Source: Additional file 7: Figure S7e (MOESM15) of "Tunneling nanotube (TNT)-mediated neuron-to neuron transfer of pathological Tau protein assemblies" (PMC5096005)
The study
The authors add fibrils of recombinant human Tau (1N4R) to cultured neuronal cells and study Tau in relation to tunneling nanotubes (TNTs), thin actin-containing, tubulin-negative membrane bridges between cells.

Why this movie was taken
It is the tracking version of live imaging of Tau fibrils in TNTs of rat embryonic cortical neurons. Neurons carried lentiviral GFP-actin; 48 h after infection they received 1 µM ATTO 568-labelled Tau fibrils for 6 h, were rinsed and filmed at 37 °C on a spinning disk microscope (63x oil, one focal plane). One greyscale panel; which channel (fibrils, actin or both) is not stated. The red circles, line and number are an overlay from the ImageJ tracking plugin, not fluorescence. No clock or scale bar is visible in the first and last frames. A related figure series was imaged every 6 s for 51 min, but the interval for these 31 frames is not stated.

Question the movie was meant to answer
Does the position of labelled Tau fibrils in a TNT between primary neurons change over time, and if so, how?

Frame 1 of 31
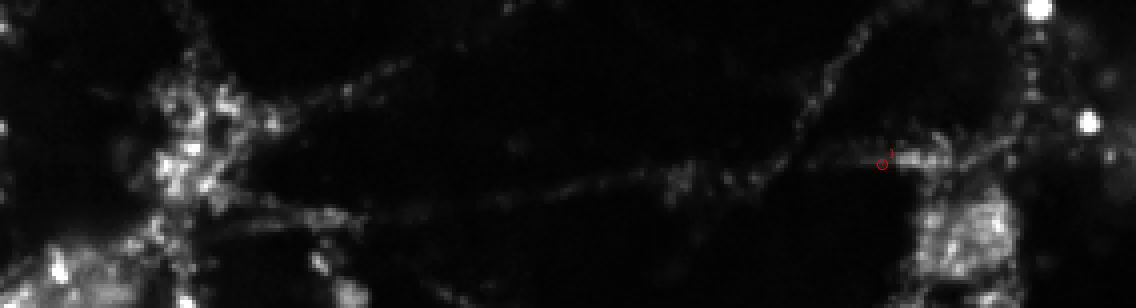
Cortical neurons that have taken up Tau fibrils are being filmed to see whether that cargo travels along a thin bridge between cells. In other work, Tau aggregates bind heparan sulphate proteoglycans at the cell surface and enter by macropinocytosis (PMC11710292), so after 6 h many are probably in endosomes and lysosomes, with some still stuck to the membrane. A TNT is a membrane tube around actin filaments. Without microtubules, cargo inside would probably depend on myosin motors or actin flow, while fibrils on the outside could drift or ride the membrane.

The signal here is the Tau fibrils: it matches the Tau channel, not the actin channel, of the two-colour recording of the same field. Two Tau-rich cell regions, one a lace-like cluster at the base of an actin-rich neuronal process and the other a rounded body beside a protrusion, are joined by a long, thin line of Tau patches, which another process meets partway along. The patchiness is therefore fibril deposits or fibril-laden vesicles rather than actin clusters. In the two-colour recording a thin actin line runs under these patches from cell to cell, as a TNT would need, but neither an open cytoplasmic connection nor absence of tubulin can be judged.

The tracked point starts on the Tau-rich protrusion of the rounded cell, with almost the whole bridge between it and the far cluster. One frame cannot show whether it is moving, or which cell its cargo came from.

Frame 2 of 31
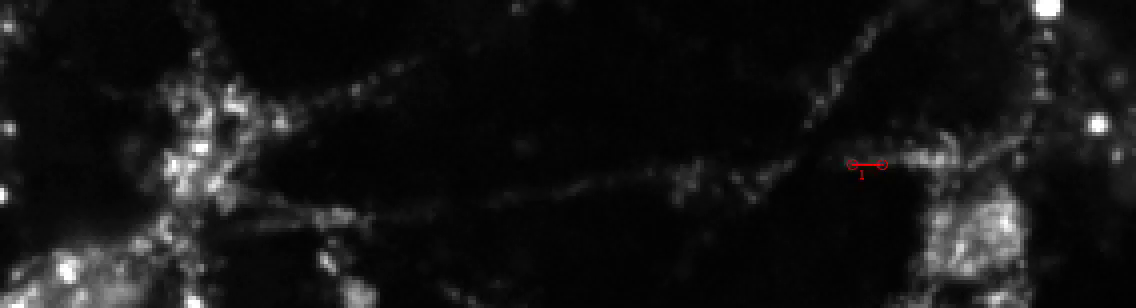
The tracked cargo is recorded as taking its first step along the bridge, away from the protrusion of the rounded neuron and toward the far cluster, by roughly a third of that cell body's width. Both neurons and the bridge shift together slightly the opposite way, so drift of the field cannot explain the step and makes the track understate it. The rounded neuron's internal Tau patches keep their arrangement, which argues against the cell contracting or pulling on the process.

What moved is less certain than the track suggests. At the new position a distinct Tau spot has appeared at the protrusion's tip, but no separate spot could be told apart from the Tau-rich protrusion at the starting point. Meanwhile a small Tau spot that lay farther out, in the dim stretch, has gone. So the cargo may have emerged from the protrusion, or that outer spot may have slipped back toward the cell, which would reverse the direction of this step.

A fibril-bearing vesicle carried by myosin along actin would fit, as would a fibril cluster sliding with the membrane or with actin flow. One displacement cannot separate these from a random back-and-forth excursion, and without the frame interval no speed can be given to test them. No transfer between cells has been shown.

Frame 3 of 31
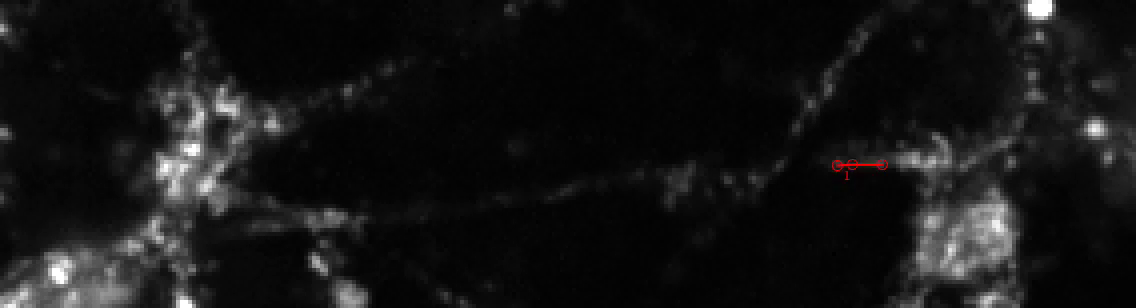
The tracked cargo takes a second step the same way, away from the rounded neuron's protrusion, but the track lengthens only about half as much as before. This time both neurons and the processes shift in the cargo's direction by about half of that step, so the cargo's own advance is small, near the limit of what can be localised. A distinct Tau spot stays at the tracked position, so this is a real slowing or near-pause rather than a lost particle. That would suit a vesicle whose myosin motors detach or meet dense actin, but jitter or diffusion would also fit. The protrusion and the cell body keep their shape, so local retraction is not evident.

The earlier description of one bridge joined by a side process needs caution: the patchy process now runs almost unbroken into the rising one, while the stretch between it and the cargo stays dim in the Tau signal. Actin in the two-colour recording of this field does cross that stretch as a thin line, so it is more likely a Tau-poor part of the bridge than a break.

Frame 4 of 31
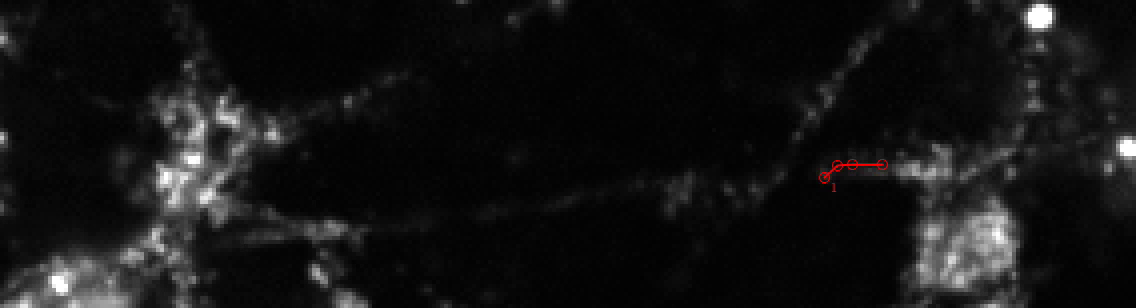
The tracked cargo keeps moving away from the rounded neuron's protrusion, a little more than in the last interval but far less than in its first recorded step. The track's downward bend is not the cargo leaving its path: both neurons and their processes shift down by nearly the same amount, leaving a net advance of roughly an eighth of the rounded cell's width. A distinct Tau spot moves with the track and now stands just off the protrusion's tip. Two small advances by a visible spot, after a first step whose start was unclear, are too few to exclude random jitter. Short, uneven steps would suit intermittent myosin pulling, but also membrane sliding or actin flow.

Beyond the rounded neuron, a much brighter particle moves farther, by more than its own diameter, away from that cell, while small spots beside it only follow the field. So mobility is not unique to the tracked cargo. This particle could be a large fibril-bearing vesicle or a loosely attached aggregate; no TNT is clearly seen carrying it.

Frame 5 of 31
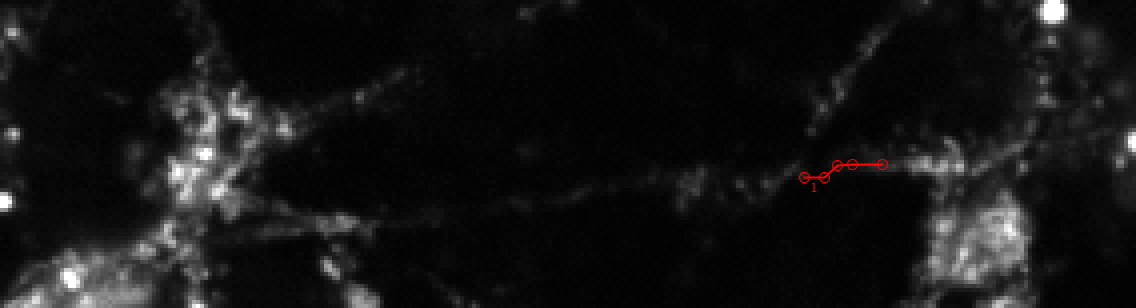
The tracked cargo speeds up again, advancing away from the rounded neuron by about a third of that cell's width, nearly as far as in its first step. Its track lengthens by less because both neurons and their processes shift the opposite way. The lace-like cluster keeps its internal arrangement during this shift, so its cytoskeleton is not visibly remodelling or reeling the bridge in.

A fourth advance in the same direction, with a fast step after two slow ones, fits a vesicle whose myosin motors re-engage actin better than steady actin flow. Membrane sliding and a biased random excursion remain possible.

The cargo has now crossed most of the dim stretch and nearly reached the place where the patchy and rising processes meet. This makes a true break less likely and a thin or out-of-focus link more likely, provided the tracking is correct. The bright particle beyond the rounded neuron now only follows the field, so its earlier jump was not sustained.

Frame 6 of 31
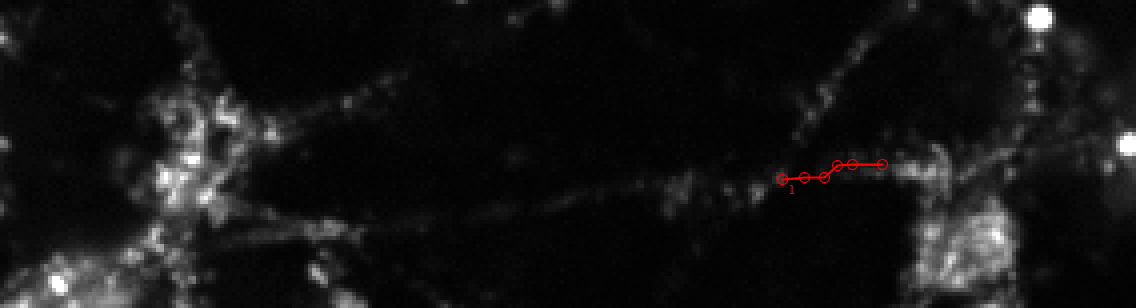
The tracked cargo makes another advance away from the rounded neuron but slows as it reaches the near end of the patchy process, around where that process meets the rising one. About half of the track's new segment is drift shared by both neurons, leaving a net step of roughly a tenth of the rounded cell's width, against about a third in the previous interval. The tracked Tau spot is distinct and brighter than in the last frame.

A second, even brighter Tau spot flares just ahead of it, about a fifth of a cell width farther along the patchy process, where only an ordinary patch lay before. It could be another fibril-bearing vesicle, perhaps arriving by the rising process or coming into focus, or part of the cargo that has already run ahead. From here the track must choose between two candidates, so the cargo's identity is less secure.

Persistent direction with alternating fast and slow steps still suits a myosin-driven vesicle better than steady actin flow. A bend, a branch or denser actin at the meeting point could be slowing it, though earlier slow steps occurred away from here, so the link to this site is only a guess. The rounded neuron's body keeps its internal pattern, so that cell is not visibly pulling on the bridge.

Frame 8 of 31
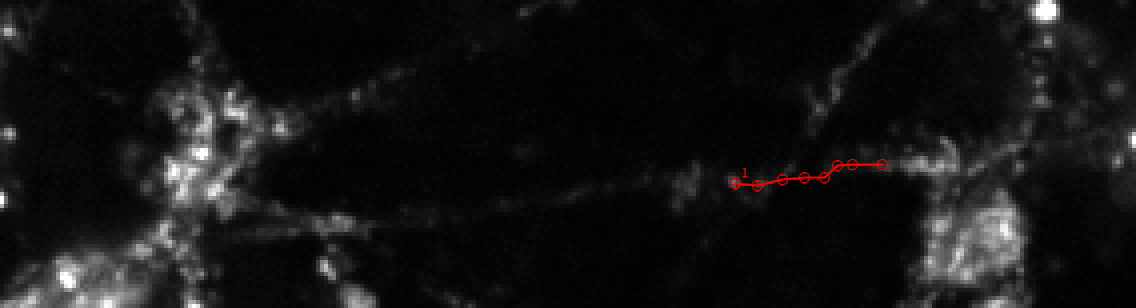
The tracked cargo continues in the same direction, passing the meeting of the two processes and entering the patchy stretch of the bridge. It takes two long steps away from the rounded neuron, roughly a quarter and then a third of that cell's width once shared drift is removed. The second looks shorter on the track only because both neurons shift the opposite way. The junction therefore did not hold or divert the cargo, which weakens the earlier guess of slowing there. Continued advance without a reversal fits myosin-driven transport of a fibril-bearing vesicle, although surface sliding remains possible.

Both new positions coincide with patches already present, but each patch brightens as the track reaches it, and the nearer one returns to its usual level after the track leaves. That is what extra Tau passing through standing deposits would do, so a real moving cargo is more likely than a track hopping between fixed patches. One ambiguity remains: the first of these steps ends almost exactly where the second bright spot stood in the preceding frame, while the spot tracked until then disappears. The tracked cargo may have joined that spot, or the track may have switched to it. Neither neuron visibly remodels, and the cargo remains far from the lace-like cluster, so no transfer is shown.

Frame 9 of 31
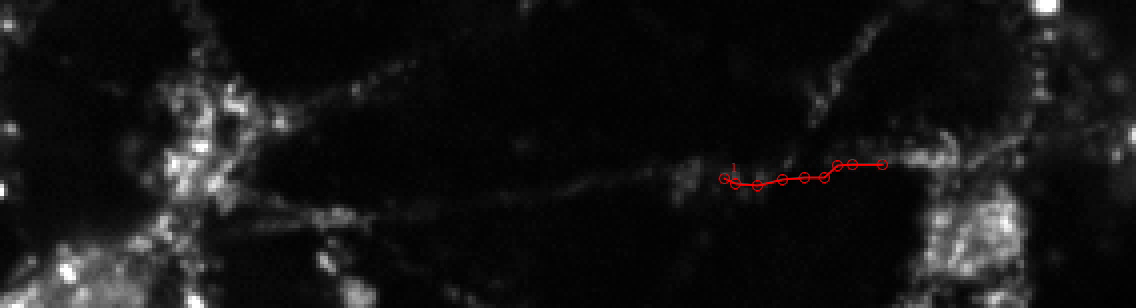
The tracked cargo makes another advance away from the rounded neuron but slows again, moving about an eighth of that cell's width after a step of roughly a third. The track's upward bend is shared drift: the lace-like cluster, the rounded neuron and the bright particle beyond it all shift up by a similar amount. The cargo's own motion is therefore nearly all along the bridge. The cluster's internal pattern moves as a rigid unit, so that cell is not visibly pulling the bridge in.

The larger patch just ahead only follows the field, so the cargo is closing on it. This argues against the whole bridge, or all its contents, sliding together, and favours a vesicle moving independently, probably by intermittent myosin pulling. Local membrane or actin flow remains possible. The slowing could reflect dense actin or crowded vesicles near this patch, but similar slow steps occurred elsewhere. The extra Tau signal is dimmer and drawn out along the bridge, with part of it already leaving the patch it had entered, so its position is less sharp than in the last frame.

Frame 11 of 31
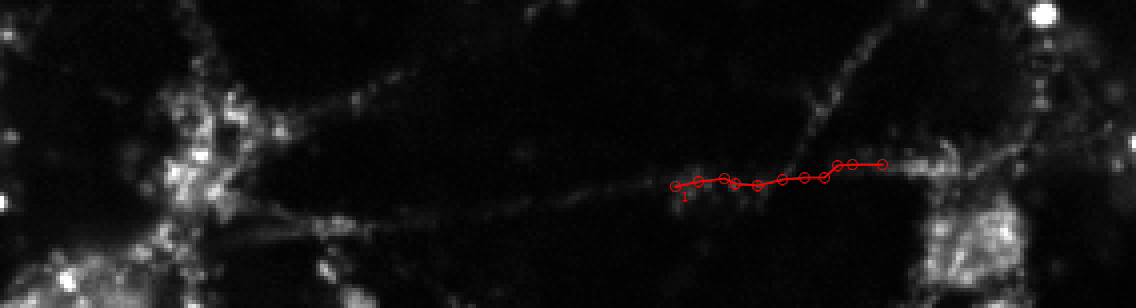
The Tau cargo reaches the near edge of the larger patch and slows there, although the track runs on ahead of it. With shared drift removed, the track makes two advances of roughly a third and then a fifth of the rounded neuron's width and ends at the patch's far side. In the untracked version of this recording, where no line hides the bridge, the extra Tau signal lags: a distinct spot moves by only about an eighth and then under a tenth of a cell width, and ends against the patch's near edge, about a third of a cell width behind the tracked point. The far side shows no comparable gain of Tau.

Passage through the patch is therefore not shown, and dense actin or crowded vesicles there could be holding the cargo up. The two-colour recording shows actin-rich round bodies beside this patch, so crowding is plausible but not proven. Advance followed by slowing at one site fits a vesicle pulled along actin by myosin, while surface-bound fibrils carried by membrane flow could behave similarly.

The patch and both neurons move only with the field, so the bridge is not being reeled in. Ahead, the bridge continues as a faint, thin line to the lace-like cluster, which supports a continuous path but does not prove an open cytoplasmic connection.

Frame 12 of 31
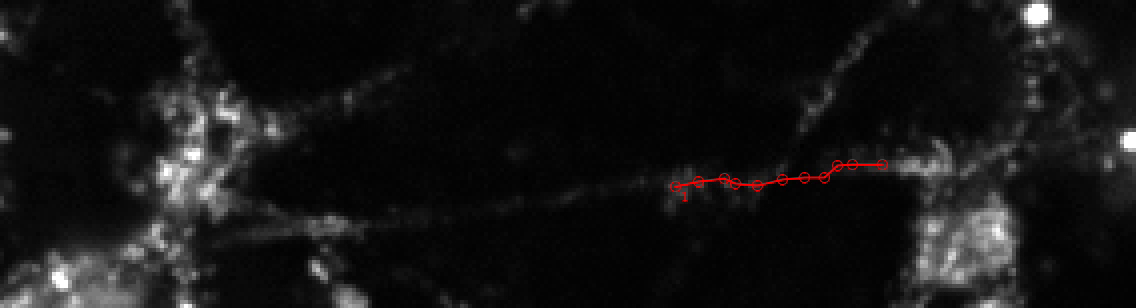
The Tau cargo pauses at the near edge of the larger patch. The end of the track stays almost where it was, on the patch's far side, while the lace-like cluster and the rounded neuron shift together in the direction the cargo had been travelling. The extra Tau spot, seen clearly in the untracked version of this recording, moves with the bridge: relative to the patch it stays within about a twentieth of the rounded neuron's width of its last position. The small backslip implied by the track is therefore field drift rather than cargo motion.

A stall of cargo that remains anchored to the bridge would suit a vesicle whose myosin motors are detached or blocked by dense actin or crowded vesicles. Steady membrane or actin flow would explain a stop less readily, unless the flow itself is intermittent. The spot is as bright as before or slightly brighter, so Tau is not leaving this site. Both neurons keep their internal patterns, so neither is visibly remodelling, and no transfer is shown.

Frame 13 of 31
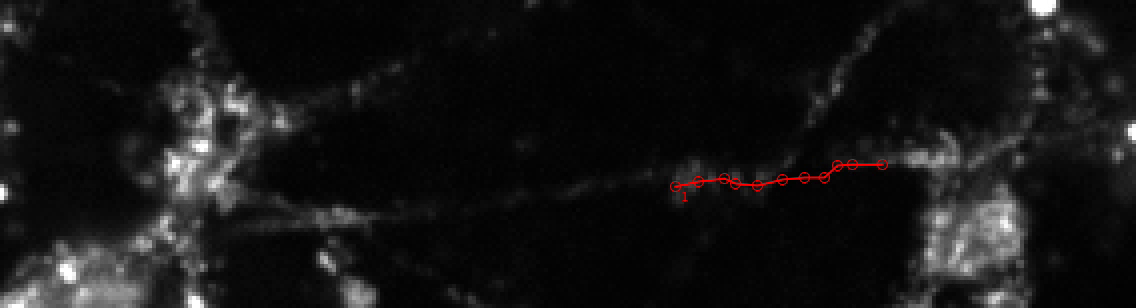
The Tau cargo remains paused at the near edge of the larger patch. The track gains no visible new point for a second interval and its end stays fixed in the picture, while the lace-like cluster and the rounded neuron shift together by about a tenth of the rounded cell's width. The cargo's own spot, visible in the untracked version of this recording, shifts with them and keeps its place beside the patch.

A vesicle still held on the bridge's actin should be carried along with the bridge in just this way, so the stall is real even though the track's endpoint does not mark where the cargo sits. Detached or stalled myosin, or crowding at the patch, remain the likely reasons, and the images cannot separate them. Fibrils stuck to the outside of the tube would also move with it. The cluster keeps its internal arrangement, so that neuron shows neither remodelling nor arrival of cargo.

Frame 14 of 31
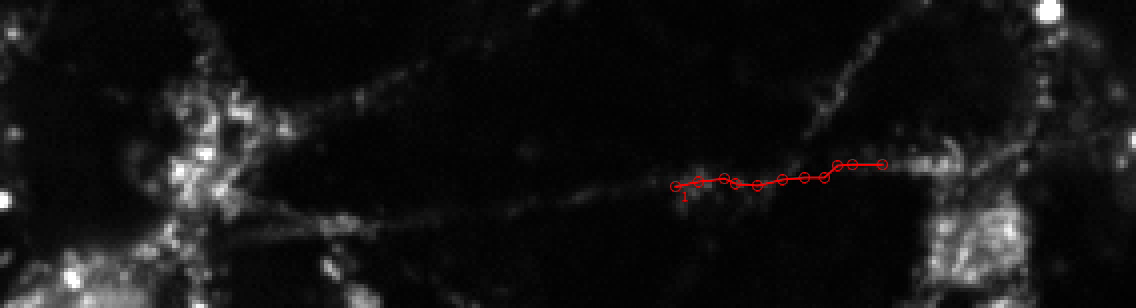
The Tau cargo stays at the near edge of the larger patch for a third interval, now pressed almost into it. The lace-like cluster and the rounded neuron again shift together, away from the cluster side and downward, and the cargo's spot in the untracked recording shifts with them, moving by no more than about a twentieth of a cell width relative to the bridge. The track gains no new point, and its end still lies on the patch's far side, about a third of a cell width ahead of the spot.

A pause this steady, with the spot's brightness maintained, points to cargo held at one place on the bridge, perhaps by dense actin, crowded vesicles or inactive motors. It argues against the bridge's surface flowing steadily toward the cluster. Farther on, a long standing Tau bead in the thin stretch brightens slightly, but nothing links it to this cargo. The cluster keeps its arrangement of bright spots, so there is no recognisable delivery, and the cargo is still well short of that cell.

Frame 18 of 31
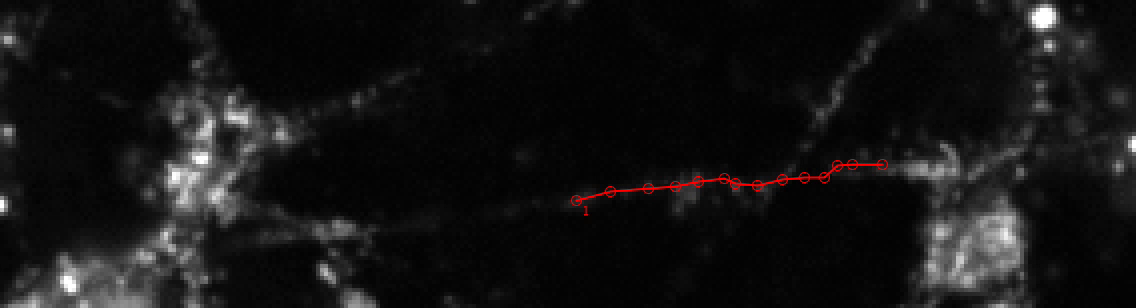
The Tau cargo leaves the larger patch and runs into the faint, thin stretch of the bridge toward the lace-like cluster, ending its pause. In the first interval the extra Tau at the patch's near edge falls back almost to its old level, and a spot appears beyond the patch at the tracked point, more than half of the rounded neuron's width farther on. The track shows this as a step of only about a fifth, because it had been placed ahead of the cargo. The next step is about two fifths of a cell width. In the third frame the track gains no point, though a weak Tau spot lies slightly farther on, and by the last frame an existing bead near the tracked point has become almost twice as bright. The cargo has now covered nearly half the distance to the cluster.

The patch stays behind and both neurons move only with the field, so the cargo is not being carried by bridge-wide sliding. Release after a long stall, followed by long runs in the same direction, suits a fibril-bearing vesicle pulled intermittently by myosin along actin, though a surface aggregate carried by local membrane flow is still possible. Other Tau spots flash for one frame behind the cargo, one near the patch and one beyond it, so a second mobile particle may be following. Identity therefore remains uncertain, and no cargo has reached the cluster.

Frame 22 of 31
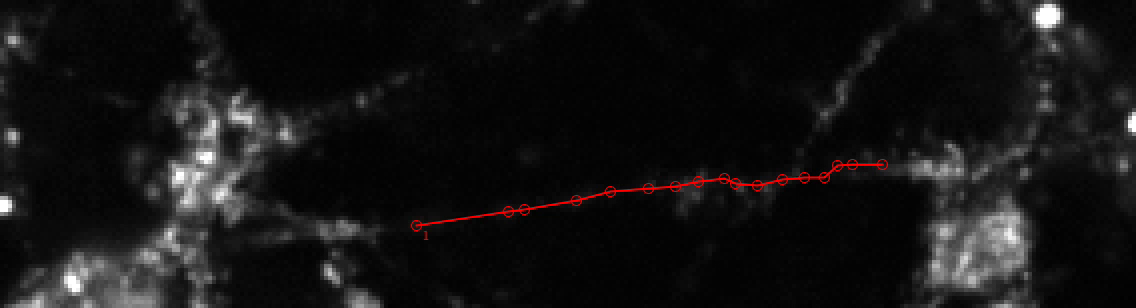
The Tau cargo makes one clear run along the thin stretch, and the track then jumps about a full cell width to near the patchy process that extends from the lace-like cluster. The spot first pauses at the bead it had reached, then advances more than half of the rounded neuron's width with its brightness clearly visible. It fades at the next tracked point, close to another standing bead. In the last frame the track moves to a faint new Tau spot about three quarters of the way to the cluster.

That last jump is the weakest link so far. In the same frame a Tau spot of similar brightness remains close to the previous tracked position, less than a tenth of a cell width farther on. The cargo may have run ahead in one interval, or it may have paused at this bead while the track switched to a different particle. The frames cannot decide between these.

The run and pause fit intermittent motor pulling of a fibril-bearing vesicle better than steady membrane or actin flow. Which motor is less certain: if neuronal bodies are roughly 10 µm wide and frames were only seconds apart, a true jump of this length would be fast for myosin V and closer to microtubule transport. With longer intervals, myosin remains plausible. The larger patch stays behind and both neurons keep their patterns, so the bridge is not being reeled in. No cargo has yet entered the cluster.

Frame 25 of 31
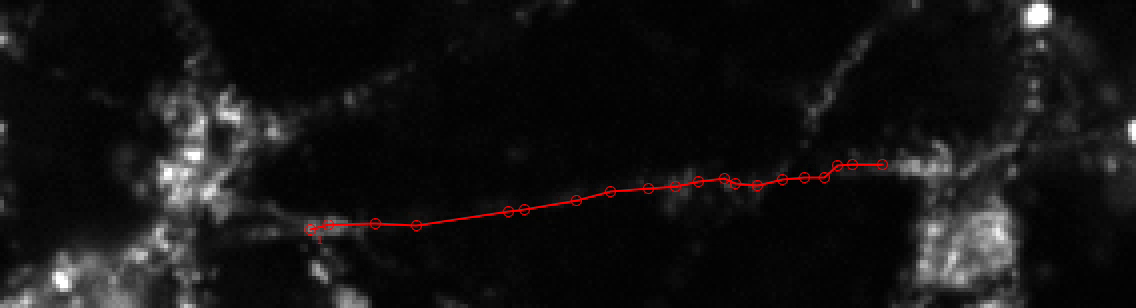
The tracked cargo reaches the patchy process extending from the lace-like cluster, then almost stops. With shared drift removed, it makes two long advances, each between about two fifths and half of the rounded neuron's width, and crosses most of the patch. A bright Tau spot marks its arrival at the patch's near end, and weaker extra Tau follows the track through it. Most of the short third step is drift, because both neurons shift the same way by nearly as much.

The cargo now sits at the patch's cluster-side end, where thin strands diverge toward the cluster and a beaded branch leaves. A stall here would suit a vesicle switching actin tracks or meeting crowded vesicles, but that is a guess; it also paused away from branches. If the patchy process is an ordinary neurite containing microtubules, dynein or kinesin could take over.

Farther back, Tau lingers at the bead where the track made its long jump, and in the last frame part of it begins to stretch from the bead toward the cluster. This may be a second, slower particle, or the original cargo left behind when the track jumped. The consistent direction of the tracked spot supports one cargo over these steps but not across the jump. Neither neuron visibly remodels. The tracked cargo remains less than one cell width from the cluster's main body, so it approaches that neuron without demonstrated entry.

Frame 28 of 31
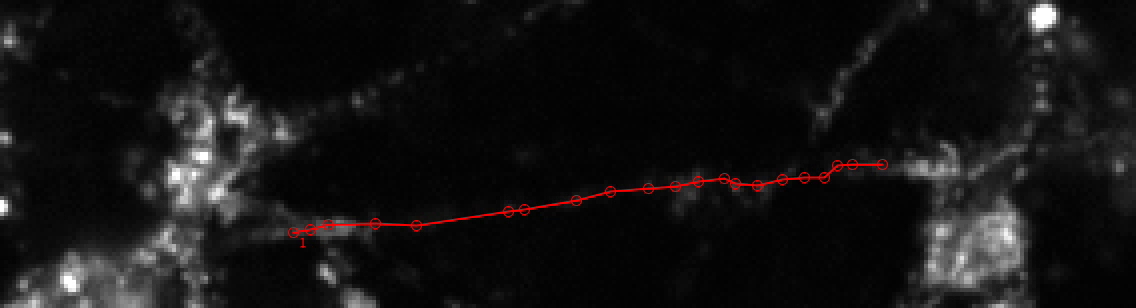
The tracked cargo pauses, then makes a short advance beyond the patchy process toward the lace-like cluster. It gains no new track point at first, while both neurons hold still, then moves a little under a fifth of the rounded neuron's width, with almost no shared drift to account for it. A bright Tau spot appears at the new position, where the strands part at the start of the lower one, so it has not followed the beaded branch. Resuming in the same direction after a stall fits a fibril-bearing vesicle pulled intermittently by a motor, and weakens the idea that crowding or the branch point trapped it. In the last step the track does not extend and the spot stays nearly in place relative to the bridge, so the cargo has paused again.

Meanwhile a fainter Tau spot separates from the bead far behind, where the track had jumped, and moves the same way by about two fifths of a cell width over two intervals before slowing, while the bead itself stays put. At least two Tau-bearing particles are therefore travelling toward the cluster on this bridge, and the slower one could be the cargo tracked before the jump.

The cluster keeps its bright-spot pattern, so that neuron is not visibly reeling in the process. The tracked cargo remains over half a cell width from the cluster's main body, and delivery is still not shown.

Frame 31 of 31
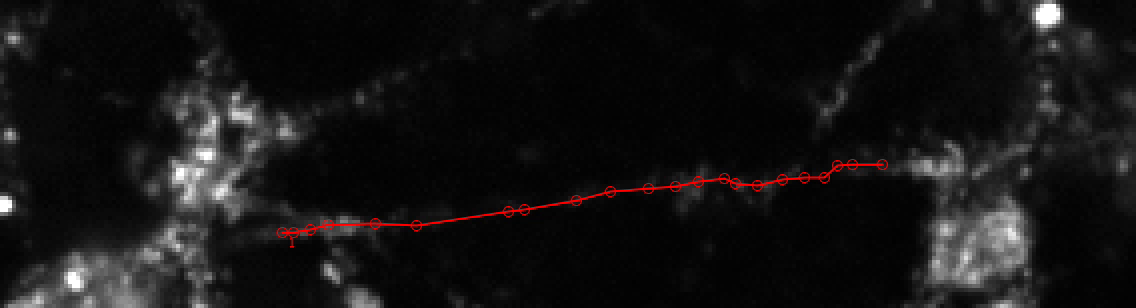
The track makes one more short advance toward the lace-like cluster, but the cargo itself has probably stalled. With drift removed, the tracked point moves about a sixth of the rounded neuron's width along the lower strand, then gains no visible point while the cells shift back and forth slightly. Its new position lies on Tau that was already there, whereas a spot close to the cargo's previous position is still present in the last frame. The final step may therefore be a switch to a standing deposit. The slower Tau spot farther back has almost stopped too, without reversing clearly.

Taken together, Tau cargo moves one way along most of the bridge, with fast runs and pauses and no reversal clear enough to rely on. Intermittent motor pulling of fibril-bearing vesicles remains the best fit, but neither the motor nor whether the fibrils lie inside the tube can be determined. Whether a single particle made the whole journey is also open, because two candidates were present at the long jump.

The cargo ends roughly half a cell width short of the cluster's main body, whose bright spots keep their arrangement. The movie shows transport toward that neuron, not transfer into it.

